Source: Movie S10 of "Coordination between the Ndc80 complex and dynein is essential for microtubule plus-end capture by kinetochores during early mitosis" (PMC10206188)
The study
The authors ask how the kinetochore's Ndc80 complex and the motor dynein contribute to the first contacts between kinetochores and microtubules in mitosis. Besides work in human cells, they rebuild the contact on glass with purified proteins.

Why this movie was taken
It is one condition of a microtubule gliding assay without cells. Purified human dynein and a shortened ("bonsai") GFP-tagged Ndc80 complex with wild-type Hec1 were fixed to a coverslip, and Taxol-stabilized microtubules were flowed in. The grey signal is rhodamine-labelled tubulin, excited at 560 nm and viewed by total internal reflection fluorescence, which lights only what lies close to the glass. Dynein and Ndc80 are not visible. Single panel; playback is 15 times faster than real time. The related figure uses minute-long recordings; the frame interval is not stated. The caption gives a 5 µm scale bar. Companion movies show dynein alone and dynein with a phosphomimetic Ndc80.

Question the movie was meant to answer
How do microtubules behave on a surface carrying both dynein and wild-type Ndc80?

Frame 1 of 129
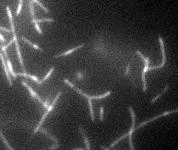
Two kinetochore components are being tested on the same microtubules here. Dynein is an ATP-driven motor that steps toward the microtubule minus end; anchored to glass, it should instead push the filament along with its plus end leading. The Ndc80 complex has no motor activity. In other work, wild-type Hec1 grips the lattice through its calponin-homology domain and its positively charged tail, which is attracted to the acidic tubulin tails, and phosphorylation weakens that grip. The experiment therefore asks whether dynein can still transport a filament that Ndc80 also holds, or whether Ndc80 acts as a brake. Because Taxol suppresses growth and shrinkage, a filament that changes position should be sliding, swivelling or detaching, not polymerising.

At this moment the surface has already captured many microtubules, since long stretches of them lie within the thin illuminated layer. Some are straight, while others bend sharply or cross and touch their neighbours. Several brighten along only part of their length, which could mean overlapping filaments, or ends lifting away from the glass. The bends may record pushing against a fixed point, but they could equally have been set at landing. A single frame shows binding, not motion, and cannot say which protein holds each filament.

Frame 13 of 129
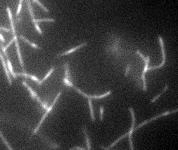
Most captured microtubules look held at this scale. The bent, branched and crossing filaments keep nearly the same positions and curvature, so the bends noted earlier are not growing under active pushing and were probably set at or before landing. This holding fits Ndc80 gripping the lattice against dynein, but inactive or sparsely engaged motors would look the same without the dynein-only comparison.

Two filaments already creep. The isolated straight microtubule advances along its own axis by about 7% of its length, and its bright stretch travels with it, so this belongs to the filament rather than marking a fixed contact with the glass. A shorter filament beside a crossing in the dense group slips lengthwise toward the crossing by about a tenth of its length, also carrying its bright stretch. The two head in widely different directions, which drift or flow would not produce; slow dynein-driven gliding is possible, though thermal motion on loose tethers is not yet excluded.

Meanwhile, an out-of-focus microtubule or small cluster sharpens as it nears the surface, then meets the end of a three-armed group, its other end still faint and probably off the glass. Its irregular path suggests diffusion and capture. A faint curved filament fades, probably by lifting away.

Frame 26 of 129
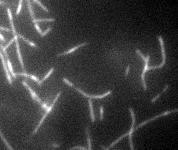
Attachments on the Ndc80 and dynein surface are lost and gained by binding while a slow creep continues. The cluster I described as captured by the three-armed group was only a transient contact: it has left, and the arm it touched is unchanged. Near the densest group, a short microtubule segment abruptly appears beyond the tip of a held filament. It arrives all at once, and Taxol suppresses growth, so it is probably a landing, or a loose end of the same filament settling onto the glass.

The shorter filament beside the crossing, below the new segment, slips lengthwise by another tenth of its length in the same direction and at the same pace as before. Its bright stretch moves with it in small steps that never reverse. The isolated straight microtubule also keeps its direction but slows, its bright stretch gaining only about 4% of its length. Dynein pulling against Ndc80 drag would give such slow one-way motion; diffusion along loose tethers should wander back and forth, so it fits less well. The dynein-only movie is needed to tell how much the surface is slowing them.

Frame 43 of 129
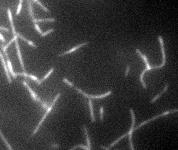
The surface still holds most microtubules, but loosely held segments can bend and reorient between their attachments. In the group that includes the hooked microtubule, a short free end that projected past the junction swings over to lie along a neighbouring arm, while the segment below the junction bows sideways and its far tip stays almost in place. The joined arm looks brighter, as two overlapping filaments would. The swing occurs early in the interval, and the bowed shape then persists, so the segment was probably recaptured. A few dyneins pushing against a fixed point could buckle a filament this way, but thermal swinging followed by Ndc80 capture is equally plausible.

This weakens my earlier view that bends were set only at landing: at least one forms on the surface.

The creep continues beside it. The shorter filament at the crossing slips a further tenth of its length, again without reversing, while the isolated straight filament gains only about 3%. Their speeds differ although both share the same glass and solution, so the difference is probably local, in how many motors or Ndc80 complexes each one meets.

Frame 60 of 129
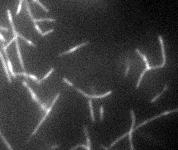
One grip gives way and shows that a held filament can store bending strain. In the hooked group, the bowed segment below the junction springs straight early in the interval, between two successive exposures. Its far tip moves sideways while the junction stays put, and the new shape then persists. The tip attachment probably failed, letting the stiff lattice relax elastically. A sideways snap without lengthwise travel does not require dynein stepping, though motor pulling could have helped break the contact. The recapture I proposed earlier was therefore temporary, at least at that tip.

Elsewhere, faint out-of-focus tubulin appears beside the small isolated segment late in the interval, probably a free microtubule passing just above the glass; the segment itself stays attached.

Slow lengthwise creep goes on. The shorter filament at the crossing moves another 5% of its length and the isolated straight filament about 3%, both in their established directions. A curved filament that crosses a long, stationary one also slides a little along its own curvature, as gliding along fixed motors would produce. The pace is low, which fits Ndc80 acting as a brake but also fits few or poorly active motors.

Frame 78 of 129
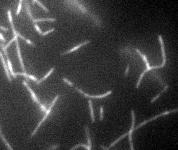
Wild-type Ndc80 and dynein keep most microtubules close to where they were, and the hooked group holds its relaxed shape, but the movers keep moving. The isolated straight filament bends near its leading end midway, then straightens, and its bright stretch advances by about 7% of its length over the interval without slipping back. A leading end that flexes while the shaft moves on suggests that this end is briefly unattached, so the push probably comes from motors farther back, though this is a guess. The shorter filament at the crossing gains about another 5% in its own direction. Thermal motion on compliant tethers could bend the tip, but would not by itself carry two filaments steadily along different axes.

Free microtubules still reach the surface layer. A broad, blurred one or a bundle enters late beside the dense group and stays out of focus, so it has come near the glass without visibly binding along its length. Blurred tubulin also recurs around the hooked group, extending from one arm and beyond the junction by the end. This weakens my reading of a simple passer-by: a microtubule may be loosely tethered there, although repeated visits would look similar.

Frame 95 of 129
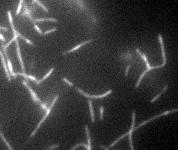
Several microtubules slip lengthwise in different directions, so the surface is moving them rather than only holding them. The isolated straight filament pauses at first, then its leading tip advances by about a tenth of its length and its bright stretch by less. Near the dense group, the short arm of the V-shaped pair slides outward, opening a small gap at its vertex, so the pair is probably two touching filaments rather than one bent one. Meanwhile a long straight filament in the dense group and the curved one crossing the long stationary filament creep along quite different axes. Residual flow or stage drift would push all of them the same way, and the long curved filament does not move at all. Weak dynein pulling against Ndc80 drag is therefore the better reading, although no motor is seen directly.

The broad microtubule or bundle sharpens briefly, then blurs again without landing, and another blurred patch of tubulin gathers over the upper part of the dense group. The blurred tubulin beside the hooked group persists as a compact patch, strengthening the case for a tether. Near the lower junction, a previously faint filament end sharpens and stays so, probably settling onto the glass.

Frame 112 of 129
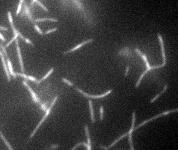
The slow creep carries on in several filaments, though too slowly to be obvious between neighbouring moments. The isolated straight filament and its bright stretch advance by about another 6% of their length, and the short arm of the V-shaped pair moves slightly farther from its neighbour. The curved filament continues to slide along its own axis, whereas the shorter filament at the crossing has become slower than before. Some filaments thus hold their pace while another decelerates, which a general loss of ATP would not explain; local Ndc80 grip, fewer motors under that filament, or the crossing acting as an obstacle could.

Activity is also visible just above the glass. Diffuse tubulin gathers beside the lower crossing, where a straight filament meets the edge of the dense group, without becoming a new sharp filament; it is probably a free microtubule passing by. Beside the hooked group, the blurred patch changes shape but stays local, as a microtubule wobbling on a tether would. The broad arc near the dense group persists and fluctuates in brightness, so it may be loosely tethered too.

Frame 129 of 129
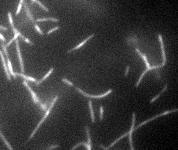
The isolated straight filament makes its largest advance so far, about a tenth of its length. Partway through, its leading end swings sideways and keeps the new heading, while the bright stretch moves forward in the same stretch and goes on creeping to the end. A grip near that end probably released, letting the tip reorient and the motors behind push more freely. The short arm of the V-shaped pair also slips further, widening its gap, whereas the shorter filament at the crossing has nearly stalled.

Beside the hooked group, the blurred patch briefly sharpens into a strand continuous with the upper arm, then swings off and blurs again. It is therefore probably an unheld filament end pivoting from that arm. The filament end near the lower junction dims again, so its settling was temporary, and the broad arc fades, weakening the idea of a stable tether there.

Overall, this surface binds microtubules firmly but still moves several of them, slowly and along their own axes, while others stay fixed. That fits active dynein working against an Ndc80 brake. How strong the brake is depends on the speed without Ndc80, which this movie cannot give.

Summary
Surface-bound dynein can push a microtubule along its axis, while wild-type Ndc80 can grip the lattice and resist. Here the two give slow, one-way creep in some filaments and none in others.

Between frames 1 and 129, the isolated straight microtubule advances about 40% of its length, at an uneven pace. The shorter filament at the crossing slips by nearly half its length in another direction, slowing as it goes. The segment that appeared by frame 26 slides away from its neighbour, opening a gap by frame 95 that widens by frame 129. Several other filaments also creep lengthwise, one of them nearly opposite to the isolated filament, while the long curved filament and two short segments stay fixed. None of the clear movers shows lasting reversal, which makes drift, flow or diffusion alone unlikely. Slow dynein gliding is the better reading.

The hooked group bends by about frame 43 and relaxes by frame 48, so attachments also fail and reform. The file holds only 31 distinct exposures, each repeated; if it spans the minute mentioned for the figure, they are about 2 s apart.

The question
On this mixed surface, microtubules stay bound and either remain fixed or creep slowly along their axes, covering less than one filament length. Frames 1, 26, 60, 95 and 129 together show this. If the companion scale bar applies, the isolated filament covers roughly 2 µm, or about 40 nm/s.

The companion movies supply the comparison. With dynein alone, most of the field rearranges, and two clear gliders cover about six to eight times more distance per exposure than the isolated filament does here, although a few short segments stay fixed there too. With dynein plus phosphomimetic Ndc80, the field changes by an intermediate amount: one filament glides about as fast as on dynein alone, while another creeps as slowly as here. This supports wild-type Ndc80 acting as a brake that phosphorylation partly lifts. It is one field per condition, so different dynein densities or activities could still contribute.

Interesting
1. Mobility differs between filaments on the same glass: even very short segments can stay fixed while longer ones creep. Because fixed short segments also occur with dynein alone, inactive motors or non-specific sticking may explain some of them, and local Ndc80-to-dynein ratio the rest. The difference is clear, its cause unknown. Imaging GFP-Ndc80 beneath each filament and varying its density would test this.

2. The movers change speed independently. The isolated filament slows between frames 13 and 60 and is fastest at the end, when its leading end swings to a new heading; the shorter filament slows steadily over the same time. Local Ndc80 bonds releasing or gathering could do this, and a general loss of ATP could not. I am confident of the difference, less so of the cause. Faster tracking, with ATP removed or dynein inhibited, would test it.

3. The hooked group bows, then straightens within one exposure when its far tip shifts, suggesting stored elastic strain held by few contacts. Its fuzzy free end also pivots beyond the upper arm. I am confident of the shape change, but motor-driven buckling is a guess. Polarity-marked microtubules would show whether dynein pushes toward the bend, and an optical trap could measure the rupture force.

